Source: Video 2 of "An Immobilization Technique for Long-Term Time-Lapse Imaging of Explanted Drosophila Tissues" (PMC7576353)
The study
The authors hold explanted Drosophila tissues in low-gelling agarose bathed in culture medium (Schneider's with insulin, serum and antibiotics), so that they can be filmed for many hours in a chosen orientation.

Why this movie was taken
To film neural stem cells (neuroblasts) of the ventral nerve cord at the stage when they are expected to leave quiescence. Quiescent neuroblasts are small and send a fibre from the cell body, on the ventral side, towards the neuropil. The central nervous system was explanted at late first instar, about 24 h after larval hatching, and mounted on its side to show the fibres. grh-GAL4, active in a subset of neuroblasts, drives UAS-syn21-GFP-p10, a cytoplasmic GFP (shown in grey); thin processes look dimmer than with a membrane marker. Two-photon imaging, single panel. Compass: dorsal up, ventral down, anterior right, posterior left. Clock hh:mm:ss, from 00:00:00 to 16:55:00; frame interval not stated. Scale bar 20 µm. The last frame shown is dimmed, possibly an editing fade-out.

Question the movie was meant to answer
What do the labelled neuroblasts and their fibres do over this period, and when?

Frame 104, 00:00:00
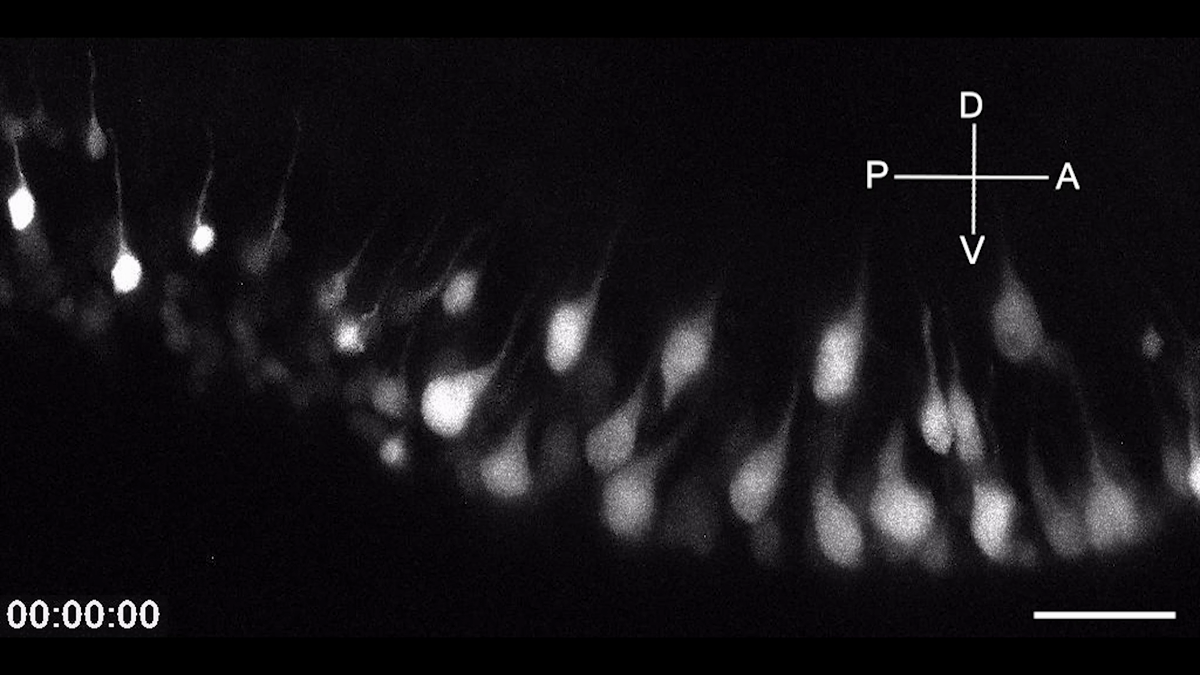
The ventral nerve cord keeps its neuroblasts in a ventral cortical layer beneath the dorsal neuropil. After their embryonic divisions most of these stem cells shrink and arrest, retaining a fibre that reaches toward the neuropil. From other work, feeding wakes them: the fat body senses amino acids, glia release insulin-like peptides, and PI3K/TOR signalling in the neuroblast drives growth and then cell-cycle re-entry. This explant lacks the fat body, but insulin in the medium may partly substitute for it. The movie asks whether the cells enlarge and divide, and whether each fibre is withdrawn, kept or passed to a daughter.

At the start, many grh-GAL4 neuroblasts still have quiescent shape: a teardrop soma tapering into one dorsal fibre, with cytoplasmic GFP fading as the process thins. They are not all alike. Posterior somata are only about 3–4 µm across with hair-thin fibres, whereas many anterior ones are roughly 6–8 µm with a broad fibre base. The anterior cells have probably begun growing, consistent with thoracic neuroblasts reactivating before abdominal ones, though segment boundaries are unmarked and lineages differ in size. No neuroblast is clearly dividing. Fainter neighbours could be weak expressors, out-of-focus cells or progeny carrying inherited GFP.

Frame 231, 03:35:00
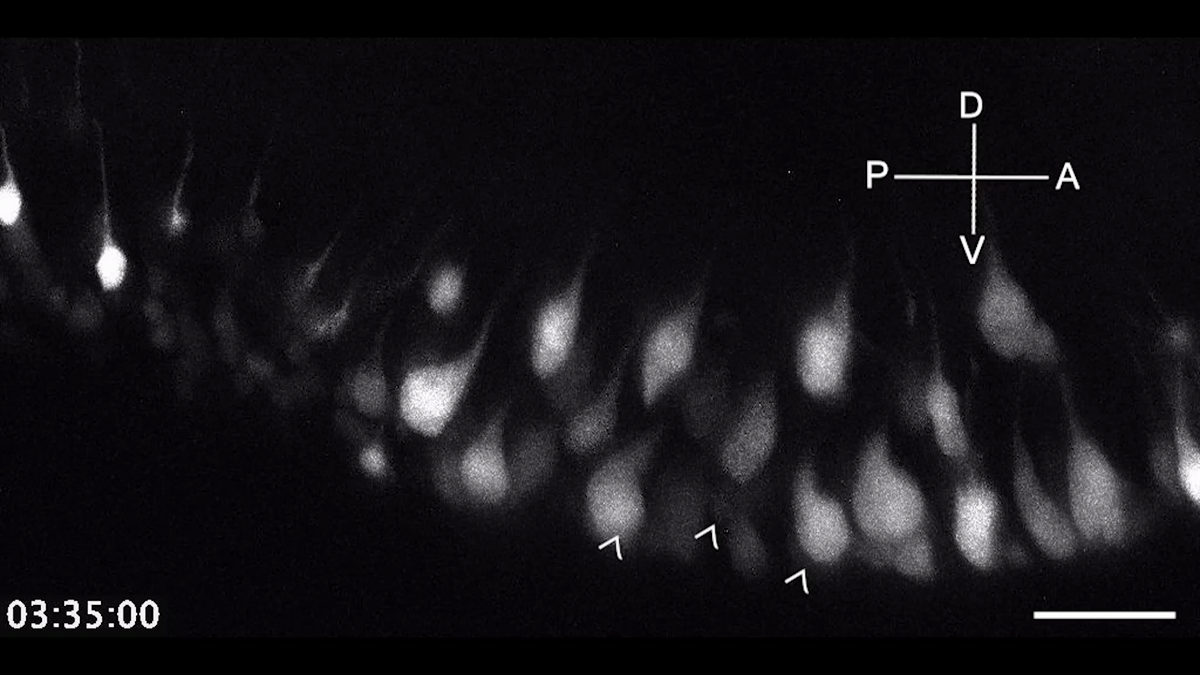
Two arrowed neuroblasts have left quiescence and divided unequally, each budding a small daughter toward the neuropil. The most anterior arrowed cell starts as a teardrop about 6 µm wide. From 01:20 its tapered base is drawn into the soma, which is round and 8–9 µm across by 01:35 and lies 2–3 µm nearer the neuropil, as expected when cortical tension rises for mitosis. At 01:45 a notch sets off a small dorsal compartment and the soma settles back ventrally. The most posterior arrowed cell repeats this: spherical at 01:45–01:50, elongated at 01:55, and at 02:00 joined dorsally to a dimmer body roughly 4 µm across, probably the ganglion mother cell.

The visible fibre fades during rounding, but within ten minutes of division the small daughter carries a taper along its old line. The daughter has probably taken over a thinned fibre; other work on this preparation reports such inheritance [PMC10913722]. Brief withdrawal and regrowth remain possible, because cytoplasmic GFP hardly shows thin processes.

The middle arrowed cell shifts dorsally and dims from 03:20, resembling the early rounding of the other two. An unarrowed large ventral cell swells toward 10 µm within about 20 minutes, too fast for ordinary growth and more like mitotic rounding. The brightest posterior cells keep small somata and thin fibres.

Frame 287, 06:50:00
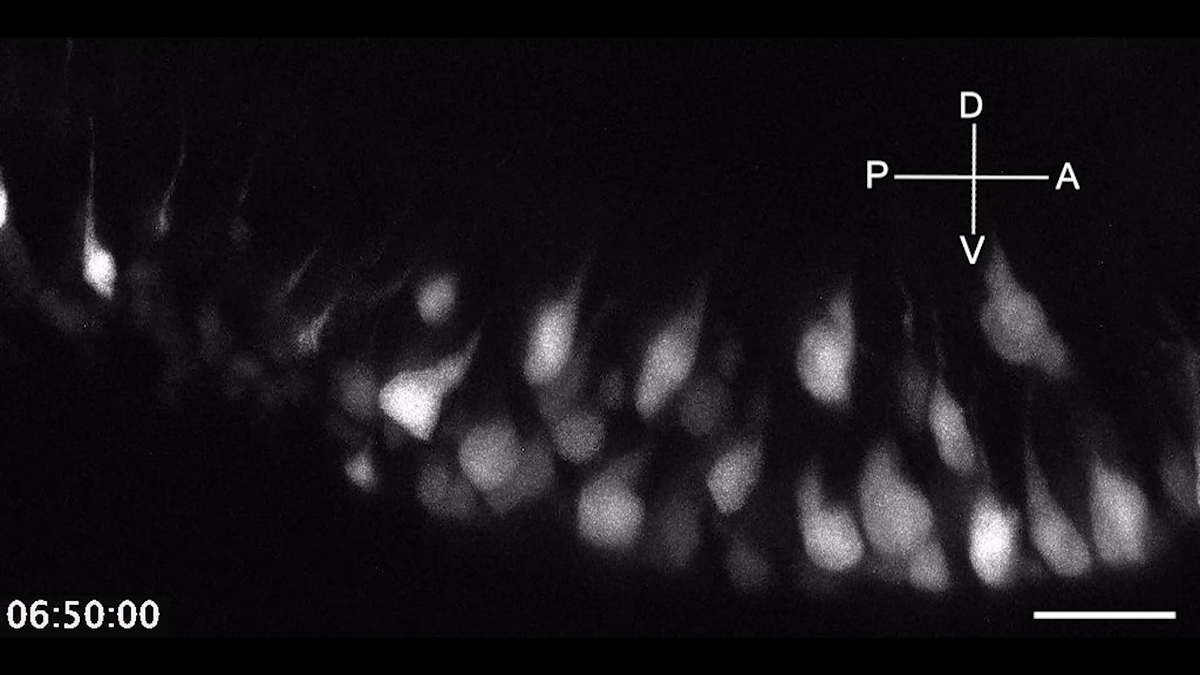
Reactivated neuroblasts are now dividing along much of the anterior and mid-cord, nearly all placing the smaller cell on the neuropil-facing side. The middle arrowed cell is round by 03:55–04:00 and at 04:05 drops from about 8.4 to 7.3 µm and moves ventrally, probably having divided, though its daughter is barely visible. The bright, irregular posterior neuroblast buds a clear body about 4 µm across at 04:10, a far-anterior ventral cell divides at 04:15, a tall bright anterior cell at 04:50 and the dorsal-most anterior cell at 05:15. The large ventral cell gains a narrow dorsal shoulder at 03:40, probably another division. Two faint mid-cord cells follow at 06:40 and 06:45. That polarity suits the known segregation of fate determinants into the small daughter.

The clearest cells lose their taper for roughly 20–30 minutes before cleavage, and the dorsal process then reappears on the small daughter. A thinned fibre passed to the ganglion mother cell explains this best; full withdrawal and regrowth would have to be very fast, but GFP falls to background there, so it is not excluded.

A more posterior mid-cord neuroblast is spherical by 06:50, probably in mitosis. The brightest far-posterior cell has not divided and keeps its fibre, although the base looks slightly thicker.

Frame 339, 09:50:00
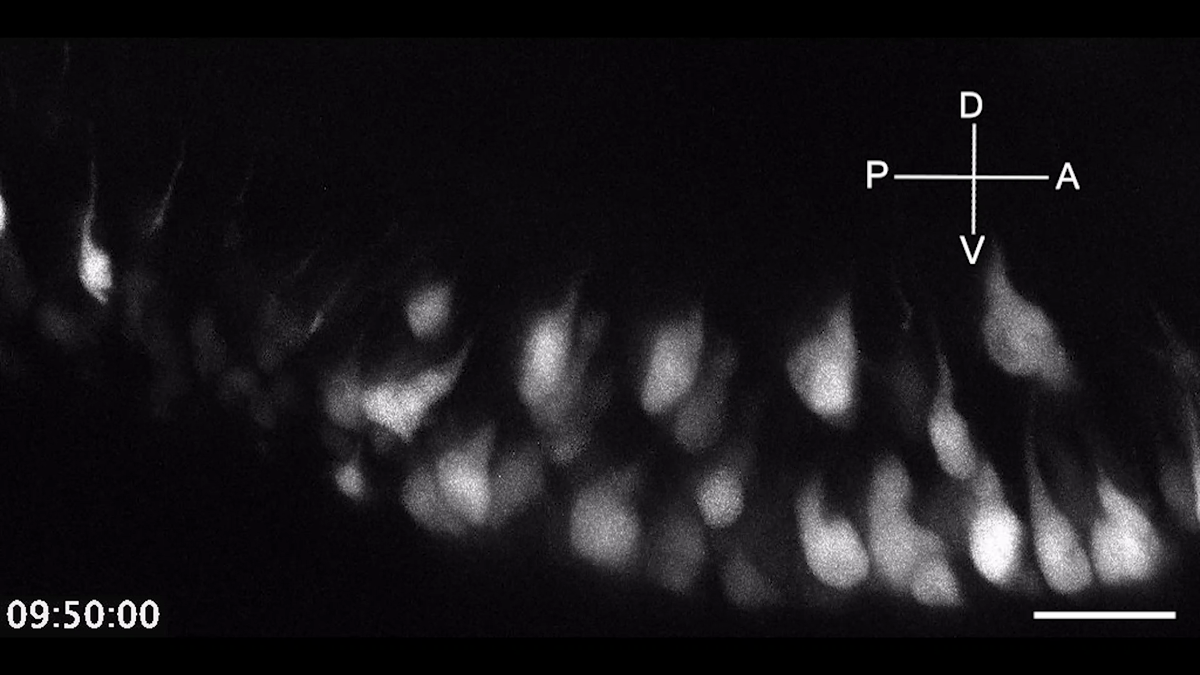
Neuroblasts continue to divide, and some are already on a second round, so they are cycling rather than dividing once. The large ventral anterior cell splits at 07:00 into a broad soma and a dorsal body about 5–6 µm across, some 3 h 20 min after its probable division at 03:40; this leaves the lobed outline seen at 09:50. The mid-cord neuroblast that was spherical at 06:50 buds a small dorsal cell at 07:05, which soon tapers along the fibre line. The middle arrowed cell rounds again and drops in size at 08:55, about 4 h 50 min after its first division, with only a faint body dorsal to it.

A bright ventral anterior neuroblast divides for the first time in view. Its tapered base disappears by 09:15–09:20 as the soma becomes nearly spherical, and at 09:30 a dimmer body about 4 µm across appears dorsally, probably the ganglion mother cell. By 09:50 the mother is a teardrop again and the daughter lies where the fibre base had been. A faint mid-cord neighbour also gains a dorsal daughter at 09:30. Another mid-cord cell rounds at 08:45–09:00 and tapers again without a visible daughter.

The brightest posterior neuroblast stays undivided, with a slightly thicker fibre base and a small ventral hook. Quiescent neuroblasts sometimes extend a second, ventral process [PMC3087489].

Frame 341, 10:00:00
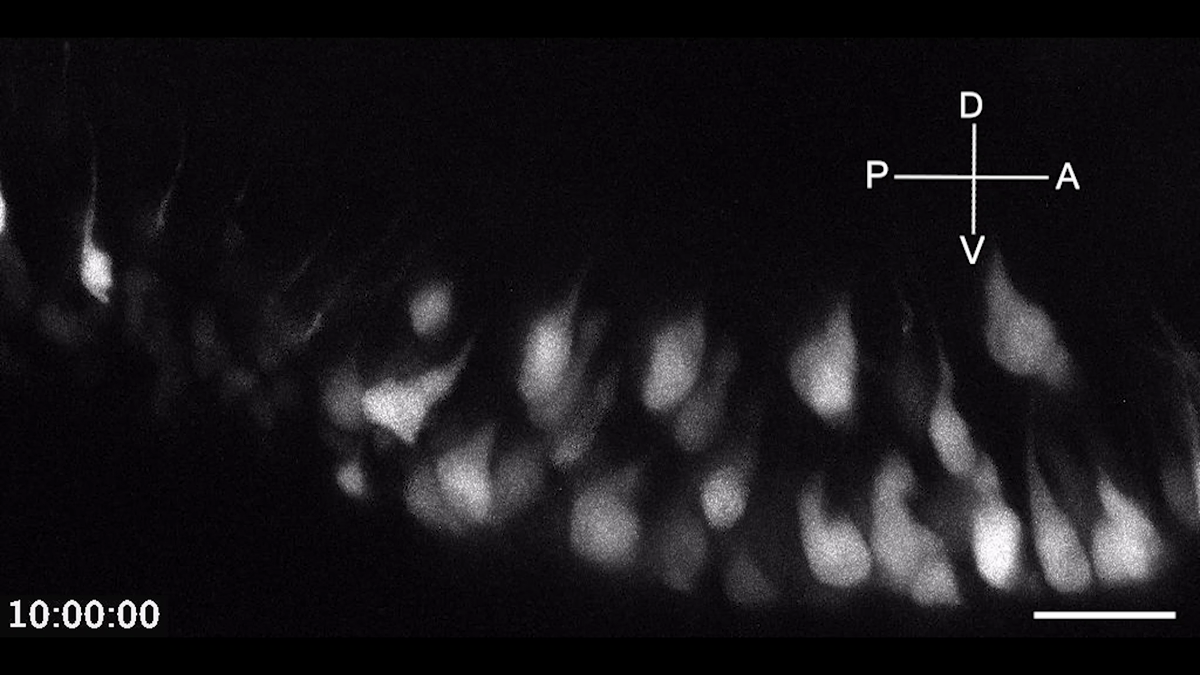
The anterior neuroblast that divided at 09:30 still has its small daughter pressed against its dorsal side. At 10:00 this dimmer body is roughly 4–5 µm across and meets the brighter mother at a clear boundary, as expected for a ganglion mother cell that stays in contact after cleavage. It lies across the line of the mother's former fibre base, so it may have taken over the fibre, but cytoplasmic GFP cannot show whether the process leaves from the daughter or passes beside it.

The lobed neuroblast just posterior keeps a rounded dorsal knob set off by a notch. The knob stands where the small dorsal body appeared at 07:00, so it is probably that daughter with the fibre base attached. A faint mid-cord cell also changed outline, so a slight focal shift may sharpen these borders.

The signal is missing at 09:55, but all cells return in place, indicating a recording gap rather than GFP loss. Other neuroblasts, including the brightest posterior one, hold their shapes.

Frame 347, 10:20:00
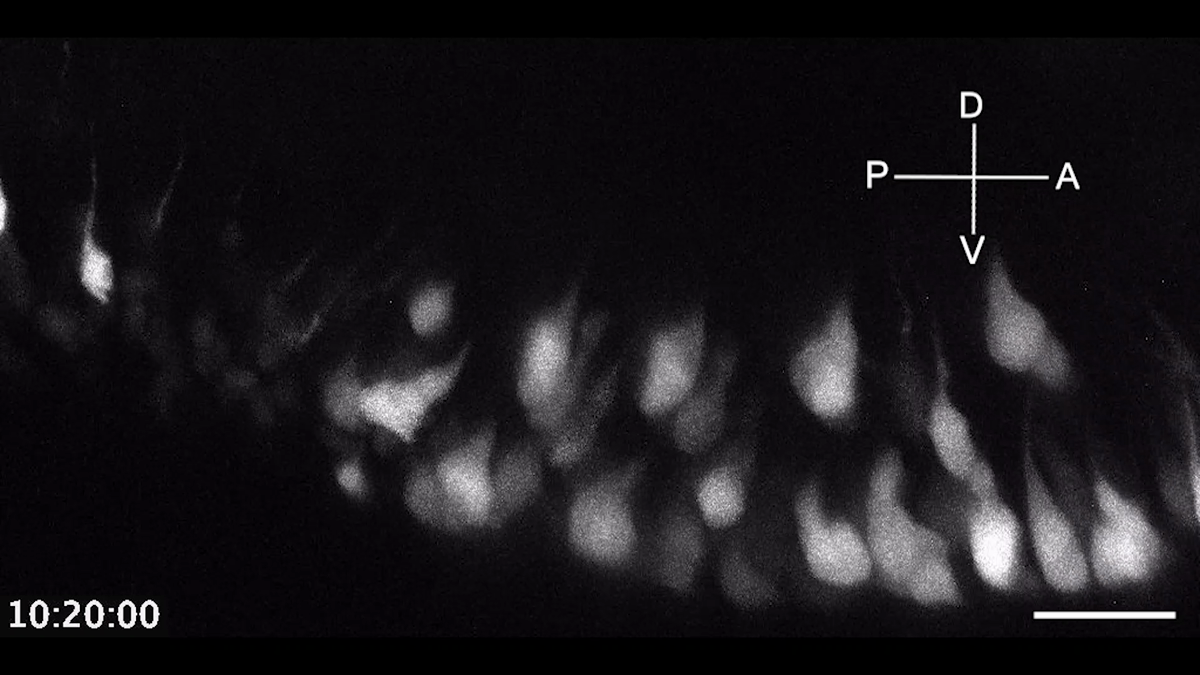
The anterior neuroblasts are mostly reshaping between divisions: over these 20 minutes no cell loses its taper to become spherical or forms a new furrow. The lobed neuroblast changes most steadily. Its dorsal knob narrows from about 6 to 4–5 µm and its notch smooths, leaving a thick, curved process that looks continuous with the soma. Because a small dorsal body formed there at 07:00, this is probably the daughter lengthening along the fibre as its cortex relaxes, much as the other small daughters changed from round to tapered after cleavage. A swollen fibre base of the mother is a less likely alternative. The smaller body at its ventral-anterior edge has been there since the start, so it is a neighbouring cell whose border is now less sharp, not a daughter.

The presumed ganglion mother cell persists between its bright mother and the teardrop cell dorsal to it, looking slightly slimmer. Its persistence supports a separate cell over a brief swelling, but fibre inheritance remains unresolved.

Neighbouring neuroblasts keep tapered dorsal processes, and the brightest posterior cell remains small, consistent with continuing quiescence.

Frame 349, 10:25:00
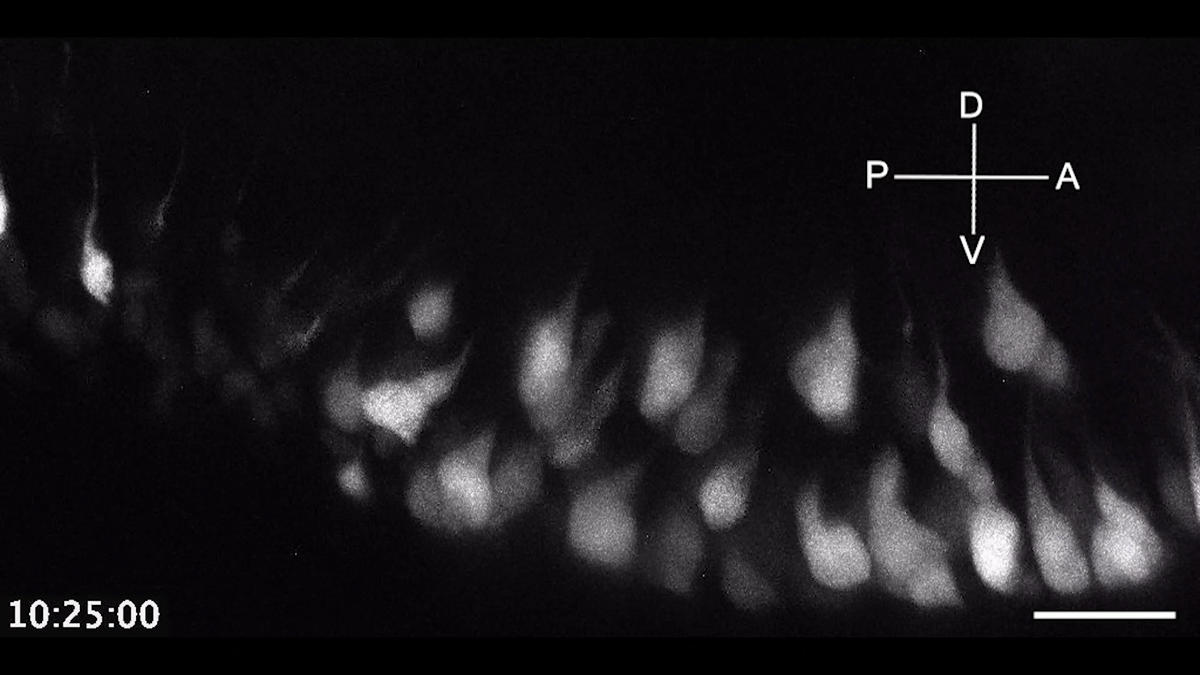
The dorsal-most anterior neuroblast may be rounding up, which would suit an approach to another mitosis about five hours after its division at 05:15. Over five minutes its soma, about 8 µm across, becomes more nearly circular, while the dimmer body of roughly 5 µm on its ventral-anterior side, which had blended into its flank, is now set off by a distinct notch. A dorsal taper remains. Since the small cell born at 05:15 lay in that position, the taper probably belongs at least partly to this daughter, and would not need to disappear when the mother rounds.

The dim ventral-anterior body is unlikely to be a fresh daughter: it was present from the start, and it lies away from the neuropil-facing side where small daughters have appeared. A neighbouring cell pressed against the soma fits better. A similar border also sharpens beside the bright, irregular cell farther posterior, and some faint fibres look crisper, so a slight focal shift could explain part of this.

The presumed ganglion mother cell, the lobed neuroblast with its thick process, and the brightest posterior cell are essentially unchanged.

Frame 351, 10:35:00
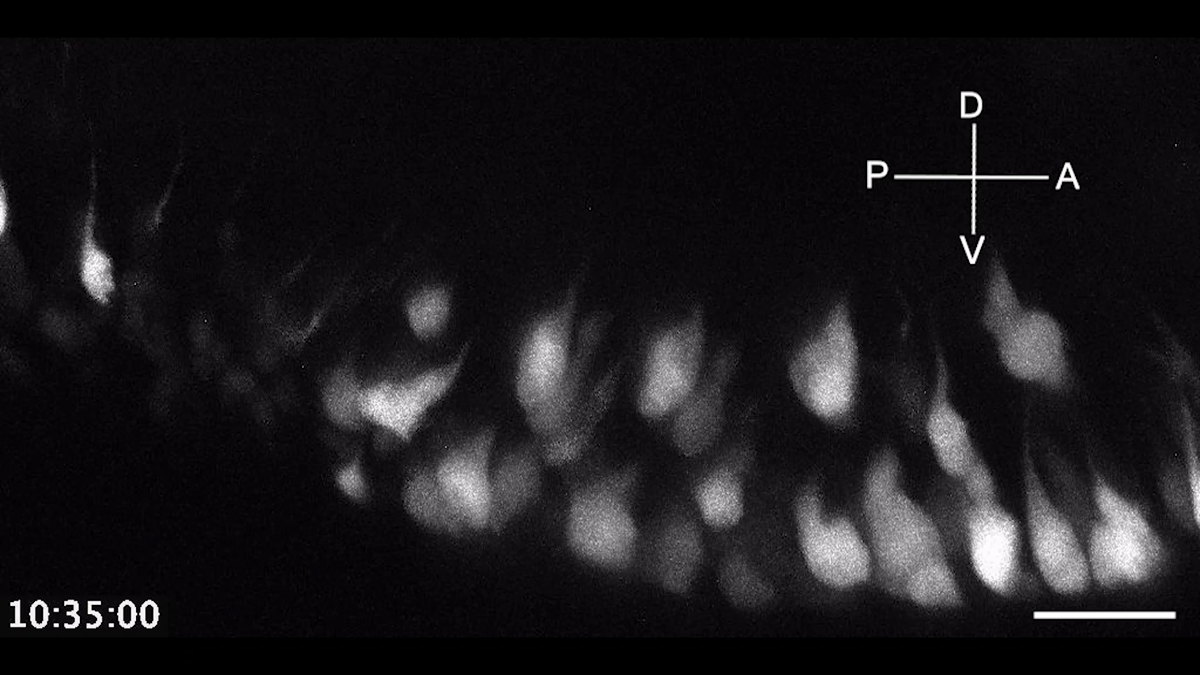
The dorsal-most anterior neuroblast is probably dividing unequally again, about 5 h 20 min after its first division at 05:15. It still has a round soma tapering dorsally at 10:30. By 10:35 a constriction separates a body about 8–9 µm across from a dorsal compartment about 4–5 µm wide, which carries the fibre base. The abrupt change fits anaphase elongation followed by actomyosin furrowing, displaced toward the dorsal pole so that the neuroblast keeps most of the cytoplasm.

The larger body sits about 3 µm farther ventral-anterior and largely covers the dim neighbour, while the dorsal process holds its place. At the first division that process disappeared from view as the cell rounded; this time it stays visible throughout. The earlier daughter, already lying there, probably holds the fibre, with the new daughter added between it and the mother. The movie cannot show how many cells the dorsal compartment contains, nor whether abscission is complete.

The ganglion mother cell from the 09:30 division shows no comparable change, and the brightest posterior neuroblast stays small.

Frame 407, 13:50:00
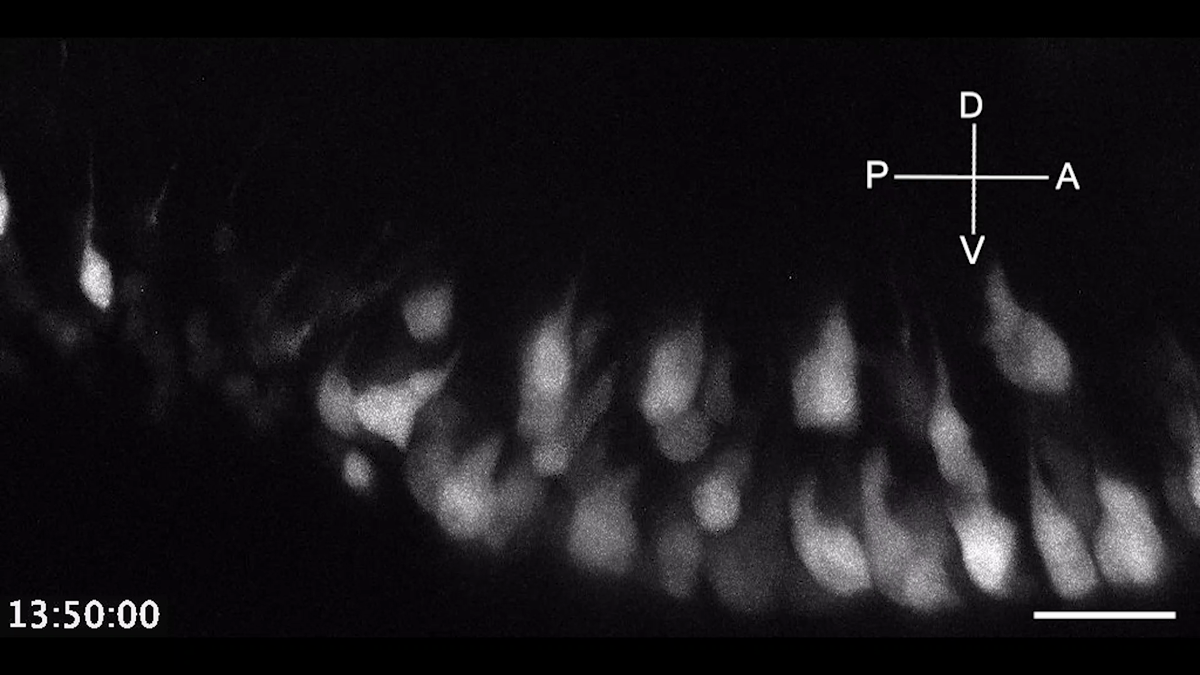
Several neuroblasts complete further unequal divisions, so the cells that woke are now cycling repeatedly. The dorsal-most one separates at 10:40 into a body nearly 10 µm across and a dorsal, fibre-bearing compartment of about 6 µm; the two then press together and their border softens, but the compartment persists at 13:50. The tall bright anterior cell swells with its taper still present and splits at 12:50 into a round soma of about 10 µm and a dorsal body of about 5 µm, eight hours after its first division. A posterior mid-cord cell rounds by 12:40 and shows a clear dorsal process set off from its soma at 12:45, probably its second division, 5 h 40 min after 07:05. A faint mid-cord cell rounds and separates from a dorsal body at 13:50, about seven hours after its division at 06:40.

In these later divisions the dorsal process stays in view, unlike in the clearest first ones. An earlier daughter probably now holds the fibre, so the mother can round without drawing it in.

The lobed neuroblast swells from 10:35 to 10:50 and narrows at 10:55, perhaps a further division. By 13:50 the far-anterior ventral neuroblast has a blunter dorsal end and may be rounding. The brightest posterior neuroblast remains small and undivided.

